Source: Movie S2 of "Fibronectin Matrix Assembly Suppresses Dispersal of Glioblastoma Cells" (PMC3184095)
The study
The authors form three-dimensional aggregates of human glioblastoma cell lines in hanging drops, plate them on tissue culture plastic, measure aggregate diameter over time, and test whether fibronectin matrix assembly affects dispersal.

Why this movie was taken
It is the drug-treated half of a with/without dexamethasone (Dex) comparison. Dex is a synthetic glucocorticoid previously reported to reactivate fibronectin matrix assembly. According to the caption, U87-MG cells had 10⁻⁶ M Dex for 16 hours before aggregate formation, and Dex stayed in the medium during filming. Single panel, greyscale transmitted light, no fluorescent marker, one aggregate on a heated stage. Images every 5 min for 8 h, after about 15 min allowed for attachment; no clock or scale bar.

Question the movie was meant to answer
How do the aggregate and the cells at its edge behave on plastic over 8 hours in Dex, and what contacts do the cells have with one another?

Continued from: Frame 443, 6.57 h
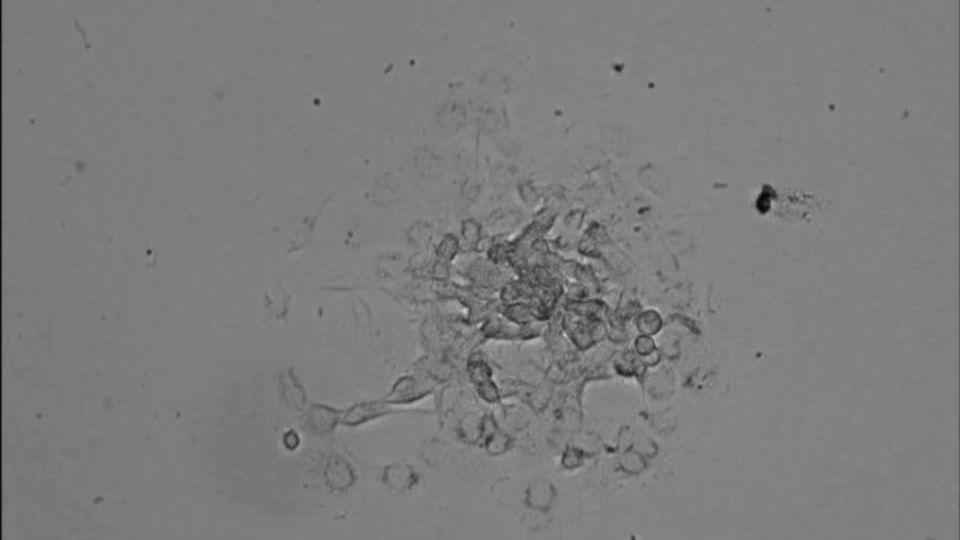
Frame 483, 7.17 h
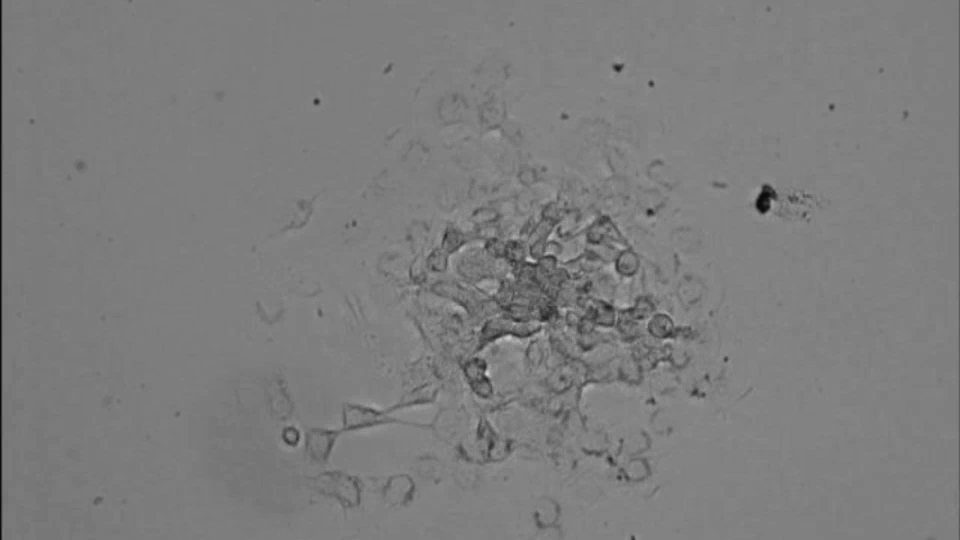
The core's cohesion is now failing group by group, although a small dense remnant still holds. The compact knot beside it, which had rounded up by 6.57 h, loses its sharp border by 6.87 h and opens into separate cells, so its contraction was only a pause. Cells in the chain toward the large round cell also flatten, and its smaller round neighbours become pale by 7.17 h. The large cell stays round, probably still short of firm integrin contact.

Traction does not simply pull cells outward. The upper spike lengthens until 6.77 h, then breaks up into separate bodies. Nearby, a round cell appears by 7.06 h, joined to an angular neighbour by a straight process; it may have rounded up after losing adhesion or to divide, or rolled off the core.

Outlying spindle cells become triangular, with concave sides and thin, straight links, which suggests tension shared between cells. The arched core margin and the rod across the cleft persist, so some contacts still resist dispersal.

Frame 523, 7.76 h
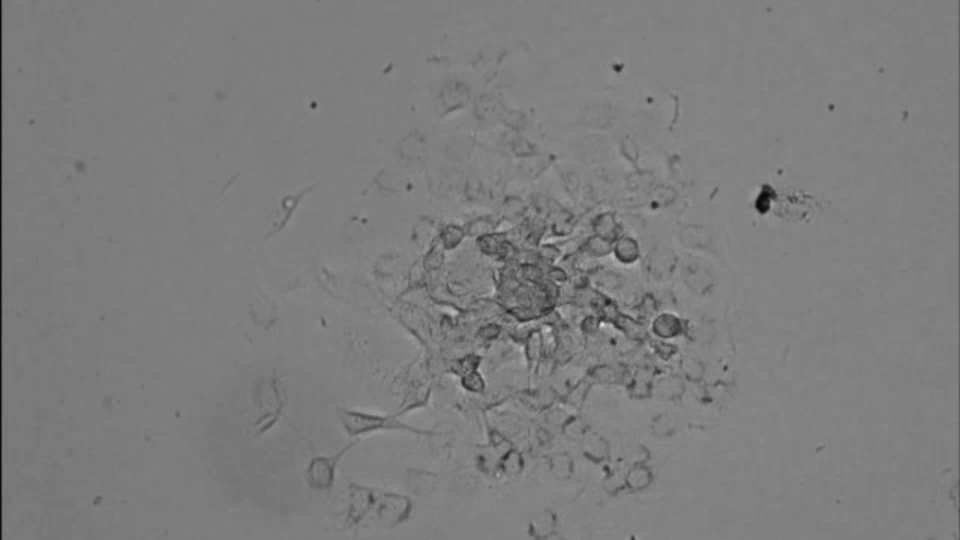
The remaining core is pulling into a tight ball as its outer links give way, so cohesion now survives mainly in this small remnant. Between 7.27 and 7.46 h its irregular outline becomes smooth and sharply bordered, and it stays that way. Over the same period the arched margin facing the lower cleft thins and breaks up, leaving separate cells by 7.57 h. Loss of that anchored edge probably let cortical tension and surviving contacts round the core. Pale, elongated cells still extend from beneath it into the cleft, consistent with continued traction at its base.

The chain toward the large round cell becomes thin and gapped, leaving that cell almost alone yet unspread. Near the upper border, the straight process fades and the angular neighbour rounds up, probably having lost its outer hold; the adjacent round cell has not divided. One rod cell grows angular projections, suggesting new attachment. Among the outlying cells, one keeps its thin link to a spindle-shaped neighbour and, from about 7.5 h, shows a second thin link to a cell on its other side, while two other spread cells come to touch by 7.66 h. Dispersed cells can therefore still hold or remake contacts.

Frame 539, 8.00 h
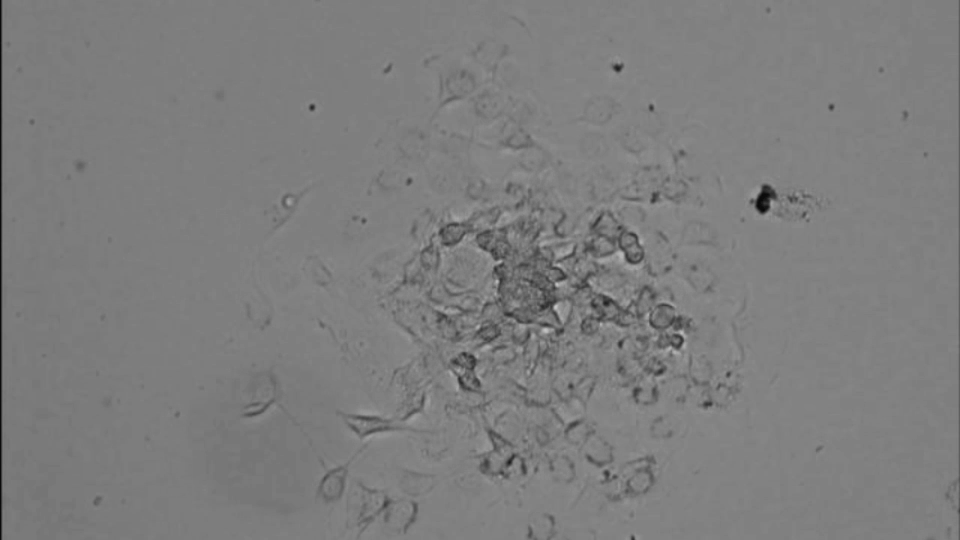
The dispersed cells are still proliferative, because one now appears to divide. The round cell at the upper border, present for about an hour, shows a faint bar across its middle at 7.82 to 7.88 h, probably chromosomes aligned on the spindle. It stays whole until 7.96 h and is pinched into two nearly equal, touching lobes at 8.00 h, the cleft lying along the same line as the bar, as expected when an actomyosin ring cleaves a mitotic cell. Its earlier rounding was therefore probably mitotic, although only the last image shows the cleft.

The core's smooth rounding was temporary. By 8.00 h its border is angular, with a cell stretched outward from its lower flank beside a gap, so traction is deforming it again. The large round cell still does not spread. An outlying cell now keeps thin links to neighbours on both sides, so separated cells retain some contact.

After eight hours, most cells have spread, many of them apart from one another, around a small cohesive core. The paper's caption for its untreated movie describes such spreading as single cells, whereas the file carrying that caption shows an aggregate that advances as one continuous sheet. The two files are therefore probably swapped, and this movie should not be read as the effect of Dex.

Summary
The aggregate behaves as a contest between adhesion among its cells and traction on the plastic. At 0.00 h cohesion dominates, and the cells form a compact, round mass. By 1.31 h basal cells have put out lamellipodia, probably gripping through integrins. By 2.65 h the border has loosened into lobes and short chains, most still connected. From about 3.2 h links fail visibly and single cells leave; one stretched neighbour rounds up just as the last strand to its partner disappears (3.38–3.41 h), suggesting that such links carry tension. By 4.67 h gaps open inside the mound.

Dispersal is not smooth. The core contracts around 5.14 h, loosens by 5.65 h, rounds again by 7.46 h and is deformed outward by 8.00 h. Surviving contacts and actomyosin probably pull it together when outer links release, until traction from its base opens it again. By 8.00 h the occupied area has grown about sevenfold, with outlying cells scattered nearly four times as wide as the original aggregate, around a core about half its original width.

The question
The movie shows how these cells disperse, but it probably does not show Dex-treated cells. Its edge cells spread as sheets, lobes and chains before many separate (0.00, 2.65, 4.67 and 8.00 h). Contacts are released gradually: cells stay joined through narrow necks and taut processes, small clusters persist (6.07 h), and thin links still join some outlying cells at 8.00 h. Yet by the end many cells lie apart, and the thick core has fallen to about half its starting area.

The paper's other movie, captioned untreated, behaves in the opposite way. From a similar, slightly larger aggregate, it spreads as one continuous sheet, with a smooth border and few separate cells, and its area grows about 3.6-fold in the same time. Its own caption, however, says that untreated aggregates tend to spread as single cells, which is what the present movie shows. Related work reports that Dex restores fibronectin matrix assembly, raises cohesion and slows dispersal, including in U87-MG (PMC5855794). Two interventions that increase fibronectin matrix assembly also change the advancing edge from single cells to a sheet: calreticulin expression (PMC5855794) and a MEK inhibitor (PMC5303286). The two files are therefore probably swapped, with this movie the untreated one. If so, the pair agrees with Dex favouring cohesive, slower spreading. There is one aggregate per condition, no treatment label in the frames and no view of fibronectin, so neither the swap nor the mechanism is proven.

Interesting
The core alternately contracts and loosens, rounding after its bridges or anchored edges fail (5.07–5.14 and 7.27–7.57 h). This could mean that outer cells hold it open under tension. I am moderately sure of the rounding but less sure of the cause, since collapsing upper layers could contribute. Laser-cutting a bridge, with and without a myosin inhibitor, would test it.

Some cells stay round for hours and then flatten within minutes (5.38–5.47 and 5.78–5.93 h), while one large round cell never clearly spreads, although it cannot be followed without a break among its neighbours between about 4.9 and 6.1 h. Firm substrate contact may act as a threshold, and the unspread cell may lack contact or be unhealthy. The timing is fairly clear, the cause is not. Confocal imaging of labelled focal adhesions with a viability dye would separate these.

One cell at the border rounds up near 7.0 h, shows a faint central bar at 7.82–7.88 h and is two-lobed along the same line at 8.00 h, so proliferation accompanies dispersal. Confidence is fairly high, although only the last image shows the cleft. Longer filming with labelled histone would settle it.

